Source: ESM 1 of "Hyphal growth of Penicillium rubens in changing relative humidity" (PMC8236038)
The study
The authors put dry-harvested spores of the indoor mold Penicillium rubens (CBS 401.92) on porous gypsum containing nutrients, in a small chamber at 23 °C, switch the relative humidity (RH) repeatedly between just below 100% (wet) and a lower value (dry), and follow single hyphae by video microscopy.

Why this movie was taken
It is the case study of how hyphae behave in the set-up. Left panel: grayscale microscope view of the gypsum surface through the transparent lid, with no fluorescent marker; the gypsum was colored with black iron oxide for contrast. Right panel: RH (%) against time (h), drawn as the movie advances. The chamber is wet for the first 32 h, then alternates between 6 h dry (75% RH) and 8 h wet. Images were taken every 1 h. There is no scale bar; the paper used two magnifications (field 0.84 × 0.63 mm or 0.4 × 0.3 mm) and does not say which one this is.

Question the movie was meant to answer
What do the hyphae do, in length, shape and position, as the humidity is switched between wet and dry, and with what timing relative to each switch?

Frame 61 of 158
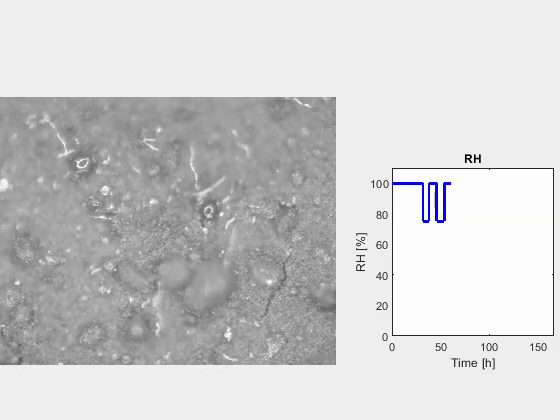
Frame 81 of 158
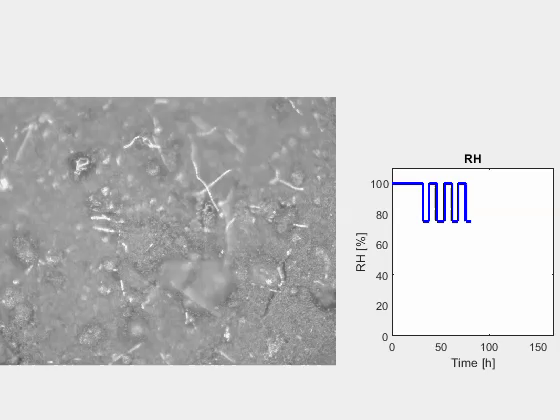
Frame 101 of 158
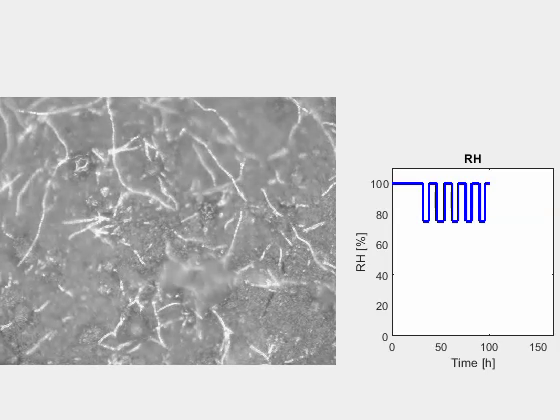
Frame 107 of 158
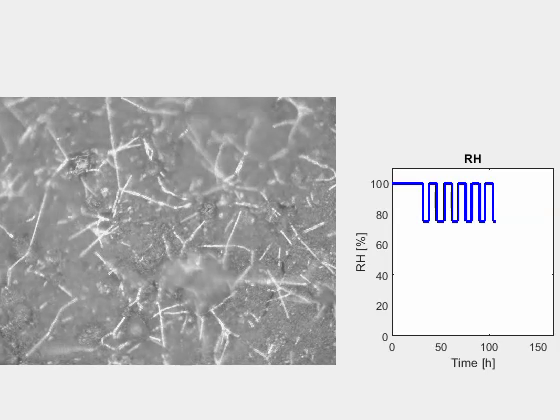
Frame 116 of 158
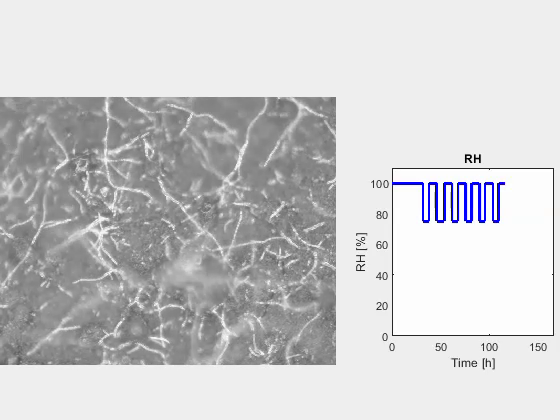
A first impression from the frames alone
Some existing tips restart from their old ends after 6-8 h at 75% RH. Seen: several filaments keep an end through a dry spell and then advance from the same place 1-3 h after rewetting. The clearest is the side branch that pulls back by 136 h, regains its end by 139 h and passes it from 140 h, speeding up to 142 h. Other hyphae in the same field do not restart. Established: earlier work cited in the notes found most P. rubens hyphae took up a death stain after much shorter exposure to 75% RH. Inference: local water held by gypsum, droplets or neighbours, or the physiological state of each tip, may decide survival. An emerging branch close behind a dead apex could mimic a restart at this resolution.

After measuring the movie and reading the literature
Some mold threads regrow from old tips
After a dry spell at 75% humidity, a minority of the mold thread ends I could follow (about 4 of 13 in one cycle, one of them clear-cut) went on growing from the same place and most stayed still; regrowth after drying is the source paper's own main result.

The claim has limits that should come first. Nothing here marks living tips, so regrowth by the original apex and outgrowth just behind a dead one cannot be separated. The reader's idea that local water decides survival was not tested numerically. And the example called clearest is wrong: by position, the side branch at 134-143 keeps its end within about 1 px from 125 to 141, while a second strand, visible from 133, grows down across it at 141-142 and continues beyond. The 125-131 example could not be identified.

What remains is real. Three hyphae shorten on drying, regain their place and then extend beyond the old end. Filament A goes from 16 to 11 px, back to 17 and on to 53.5 px by frame 61; oblique neighbour A2 does so after two successive dry spells, then only recovers after a third. The third is the hypha of the paper's Fig. 3; its automatic tip reading failed.

In a by-eye census of one cycle, 4 of 13 followable ends advanced, 8 did not and 1 was ambiguous. Only one of the four is clear-cut, and some static ends were not growing before drying, so this is not a survival rate. Advancing and static ends lie at similar distances from the droplets, which does not favour a simple distance rule, but numbers are too small to settle it.

The quoted delay is also soft. The plot draws the second dry spell as 8 h instead of 6 h, and hyphae visibly relengthen up to 2 h before the drawn rise. From visible rewetting, A restarts at about 3-4 h and the Fig. 3 hypha at about 2-3 h, against the paper's 4 h.

The best explanation is reversible water loss and resumed growth, about 80% likely to be the same apex in the three clear hyphae. Branching behind a dead tip is the main rival.

The source paper already says that hyphae regain position and regrow after about 4 h, shows one from this movie, plots restart times, lists no regrowth as another outcome and rejects the earlier view that dried tips are unviable. That earlier study, on the same species and gypsum, saw stopped tips fail to resume. Death staining at 75% RH was on another substrate. All nine figures were opened. What is left is why one tip restarts and another does not, which this movie cannot answer.

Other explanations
1. Branch just behind a dead apex: fits van Laarhoven 2016, which inferred branching. No kink or side bud visible in A or A2 at about 1 µm pixels and 1 h frames. About 15-20% for the clear hyphae; not testable here.
2. Crossing hypha or one coming into focus: explains the side branch (about 90%), may explain some of the 3 probable census cases, unlikely for A and A2 (under 5%; stepwise advance over 5 or more frames).
3. Relengthening mistaken for growth: explains A2 at 82, not the advances past the former end in A and A2.
4. Drift: excluded for the clear cases.
5. A fast 1-3 h response distinct from the paper's 4 h: not established; time zero is uncertain by up to 2 h.

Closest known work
Nearest: PMC8236038 (source, opened): same movie, same claim, timing plotted. Only the tip-by-tip failures and the local cause are left.
PMC4835577 (van Laarhoven 2016, passages opened): same species and gypsum, one low-RH period; stopped tips did not resume and new hyphae were inferred to be branches. Opposite result, contradicted by the source.
PMC4988216 (Segers 2016, passages opened): at 75% RH some P. rubens hyphae stained dead after 45 min and most after 105 min; no regrowth after one week. Other substrate, no single tip followed through a cycle.
PMC7138781 (abstract only in search, not opened): apical compartments of P. chrysogenum can sustain growth alone; not about drying.

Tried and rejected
Automatic tip reading on the Fig. 3 hypha failed (crossing filaments); kymograph and sheets used instead. For the side branch, threshold 130 saturated on background and frames 122-124 are contaminated at 140. For the short filament, threshold 165 jumps between 20 and 27 px through neighbouring signal; 175 is stable at 18-18.5 px. Left filament (70,284), tried as the 125-131 case: no clear advance. Consecutive-frame correlation dates rewetting only from about cycle 4; early cycles rely on filament length. Only one cycle was counted, as later fields are crowded. No numerical survival-distance test.

